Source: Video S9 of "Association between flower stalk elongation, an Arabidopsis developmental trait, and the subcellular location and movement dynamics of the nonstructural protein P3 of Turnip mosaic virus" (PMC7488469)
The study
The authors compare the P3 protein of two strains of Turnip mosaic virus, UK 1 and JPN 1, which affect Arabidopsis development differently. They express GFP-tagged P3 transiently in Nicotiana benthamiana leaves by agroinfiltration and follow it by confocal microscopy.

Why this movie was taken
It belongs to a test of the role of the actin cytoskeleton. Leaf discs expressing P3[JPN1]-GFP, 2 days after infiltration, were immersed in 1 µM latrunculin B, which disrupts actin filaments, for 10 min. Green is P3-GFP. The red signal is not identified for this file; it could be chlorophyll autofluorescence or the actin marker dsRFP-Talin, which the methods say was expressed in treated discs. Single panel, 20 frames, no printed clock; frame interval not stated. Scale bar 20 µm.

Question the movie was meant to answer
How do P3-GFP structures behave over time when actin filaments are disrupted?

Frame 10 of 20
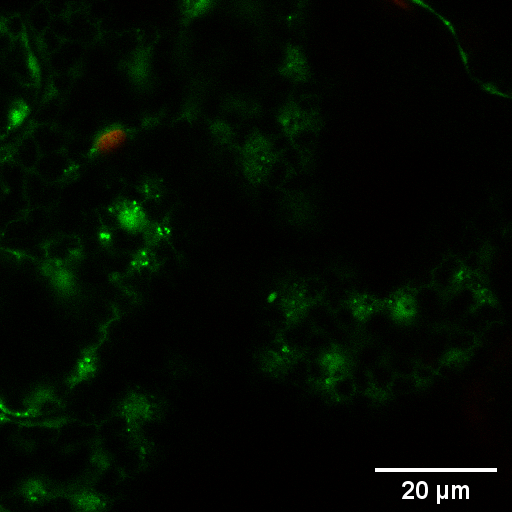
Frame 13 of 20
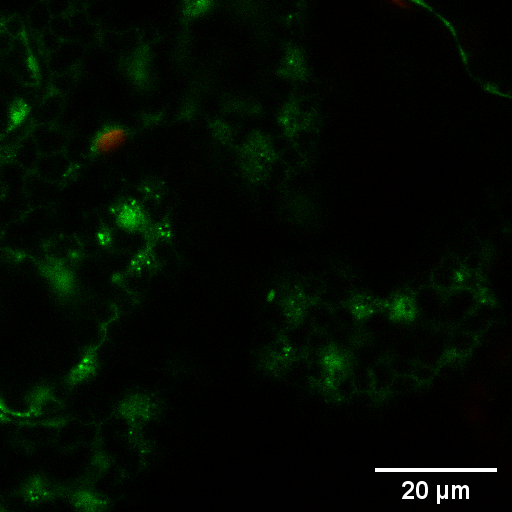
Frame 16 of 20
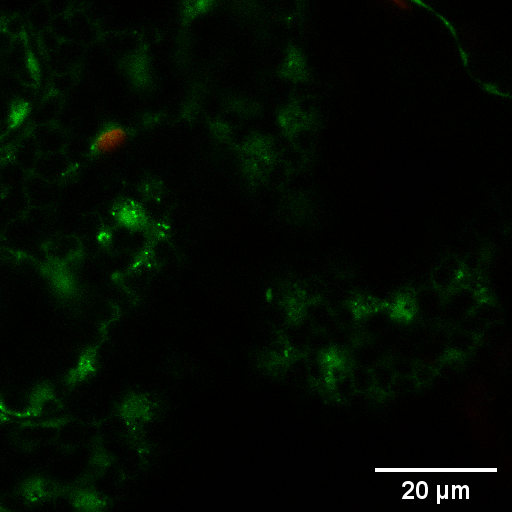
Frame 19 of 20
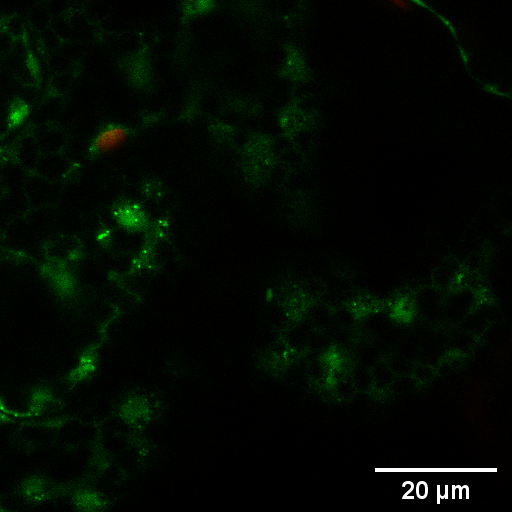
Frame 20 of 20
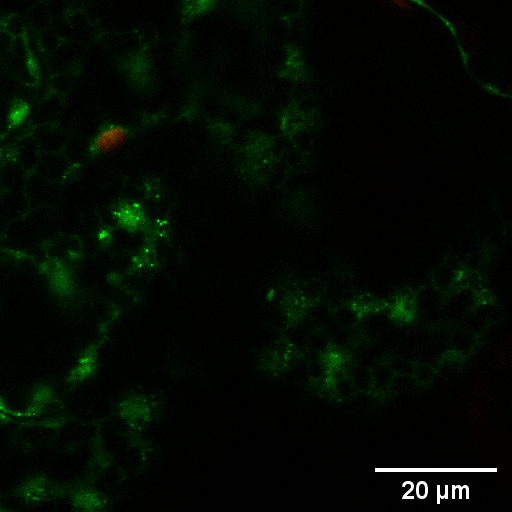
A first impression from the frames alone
P3 puncta repeatedly arrange around an unlabelled centre in two separate groups, without merging. Seen: the compact body opens from a bar into a ring about 2 µm across with an unlabelled centre. Its bright part shifts around the rim, and it resolves into separate puncta by frame 18. In frame 15 the group on the other side of the brightest island also forms an arc around a dark gap. Established: in Arabidopsis, ER exit sites can form a beaded ring around a Golgi stack (cited in the notes). Inference: the repeat suggests an unlabelled organelle, such as a Golgi stack, vesicle or lipid droplet, acting as a scaffold that keeps P3 bodies together yet apart after actin treatment. Chance arrangement of four or five jostling puncta remains a real alternative.

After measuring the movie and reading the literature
Viral protein dots sometimes circle small dim centres
In leaf cells treated with an actin-disrupting drug, one group of fluorescent viral-protein dots looks ring-like more often than random dots would and a second only briefly, but what lies in the centre was never labelled.

First, what cannot be shown: nothing labels the centre of these rings, so no organelle scaffold is demonstrated, and the claimed repeat in two groups holds above chance in only one.

P3 of Turnip mosaic virus lies on the plant ER and gathers into dots. With actin disrupted the dots stop travelling but keep oscillating, as the authors report.

The shapes are real. The compact body opens into a closed rim 1.6-1.8 µm across in frames 13-15, becomes an open arc, and closes again by frame 19. Matched solid bars never gave such a hole (0 of 400), though the weak holes of frames 18 and 20 are marginal. The centre is dim, about 60 grey levels against 22 outside the halo, not empty. The neighbouring group of three to five dots forms the frame 15 arc, but also rings from frame 7 onward. Merging cannot be judged in the saturated body.

Is it chance? A fixed circle test passed the group in 7 of 17 frames against 1.5-1.8 expected, the body in 1 of 5 against 0.3-0.5, and every other cluster in 1 of 53 against 1.5-2.7. Allowing for correlated frames, the group's P is about 0.001 to 0.08, and it was chosen because it looked like a ring. Whole-movie rates, here 4 of 49 and in S5 23 of 470, S7 3 of 102 and S11 2 of 43, lie near or modestly above null. That test formed a scorable cluster from only 173 of 400 simulated four-dot rings, so low rates do not rule rings out.

Other movies add a related form. In S8, also latrunculin-treated, two dim P3-GFP rings keep a darker centre in all 36 unique frames, and a bright P3 body stays beside one. In untreated S5 a bright dot changes place on the rim of one dim ring for roughly 23 frames. Neither has red signal above background to speak of. These are few, hand-picked, and not beaded, but they show that small P3-outlined rounds exist and do not need actin loss.

The most economical reading is dots on small ER loops (about 45%); chance is close behind (about 35%). The paper shows P3 on ER polygons, and loops of this size exist here. The nearest opened paper describes 1.5 µm exit-site rings around Golgi stacks in Arabidopsis, cycling without the cytoskeleton. The Golgi version is weaker for P3, which stays apart from the Golgi marker in Figure 2. What is left as new is only that P3 dots may adopt a similar layout; an ER, Golgi or droplet marker would decide.

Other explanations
1. Chance arrangement of jostling dots (about 35%). For: body and other clusters at or below null; whole movie 4 of 49 cluster-frames, 8.2% vs 5.5%; non-treated movies near null. Against: group excess; all 4 hits in a check fall in the two named groups; S5 4.9% vs 2.8%. The a check pipeline missed the frame 15 arc and, in simulation, formed a scorable cluster from only 173 of 400 four-dot rings, so its overall rate cannot exclude rings.
2. Golgi stack with a beaded ring of P3 (about 10%). For: Arabidopsis exit-site rings are about 1.5 µm and their cycling survives latrunculin B plus oryzalin. Against: P3[JPN1] and Golgi marker do not co-localise (PCC 0.267) and I saw no P3 ring round a Golgi dot in Figure 2g; adjacency is not excluded by PCC.
3. Rigid tilting disc (about 5%). Against: long axis varies 1.5-2.6 µm, bright parts change relative place.
4. Noise or saturation (about 5%). Against: 0/400 false holes above 8. For: frames 18 and 20 are marginal.
A chlorophyll plastid as centre is unlikely: no red above 18 in the body.

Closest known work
Nearest opened paper: PMC7322076. Same: sub-micron dots in rings of about 1.5 µm on ER cavities, cycling without cytoskeleton. Differs: Arabidopsis exit-site markers, a labelled Golgi in the centre, stable association; here viral P3 in N. benthamiana, centre unlabelled, arrangement fleeting. Left as new: only that P3 dots may adopt such arrangements, unproven.
PMC7488469 (source, opened): P3 on ER polygons, oscillation under latrunculin; no rings described.
Abstract only, not opened: PMC9585722 (plant ER exit sites linked to Golgi), PMC13583387 (TuMV and lipid droplet machinery), PMC4419519 (TYLCV V2 aggregates and cytoskeleton). Six searches found no paper on P3 rings.

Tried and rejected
My first draft said rings occur at the chance rate; splitting the count by group contradicted that for one group, and S8 was wrongly called free of rings, so both statements are withdrawn. Hole depth as main test: simulated even rings of 4-6 dots pass only 0-38%. First simulations used a broad PSF and were redone. Shuffling dots across frames gave 7 of 18 versus 3.3 expected for the group and 2 of 7 versus 1.9 for the body, but keeps the radial distribution. The recurring hole pixel in the body (239, 104-105 in 14, 15, 17, 18, 20) was not tested against a null. The S8 ring radius of 0.59 µm sits at the search floor; the averaged profile in a check peaks near 0.8-0.9 µm, so size is uncertain. Field-wide hole scan in S5 mostly found ER mesh. Rigid disc and chlorophyll centre rejected.

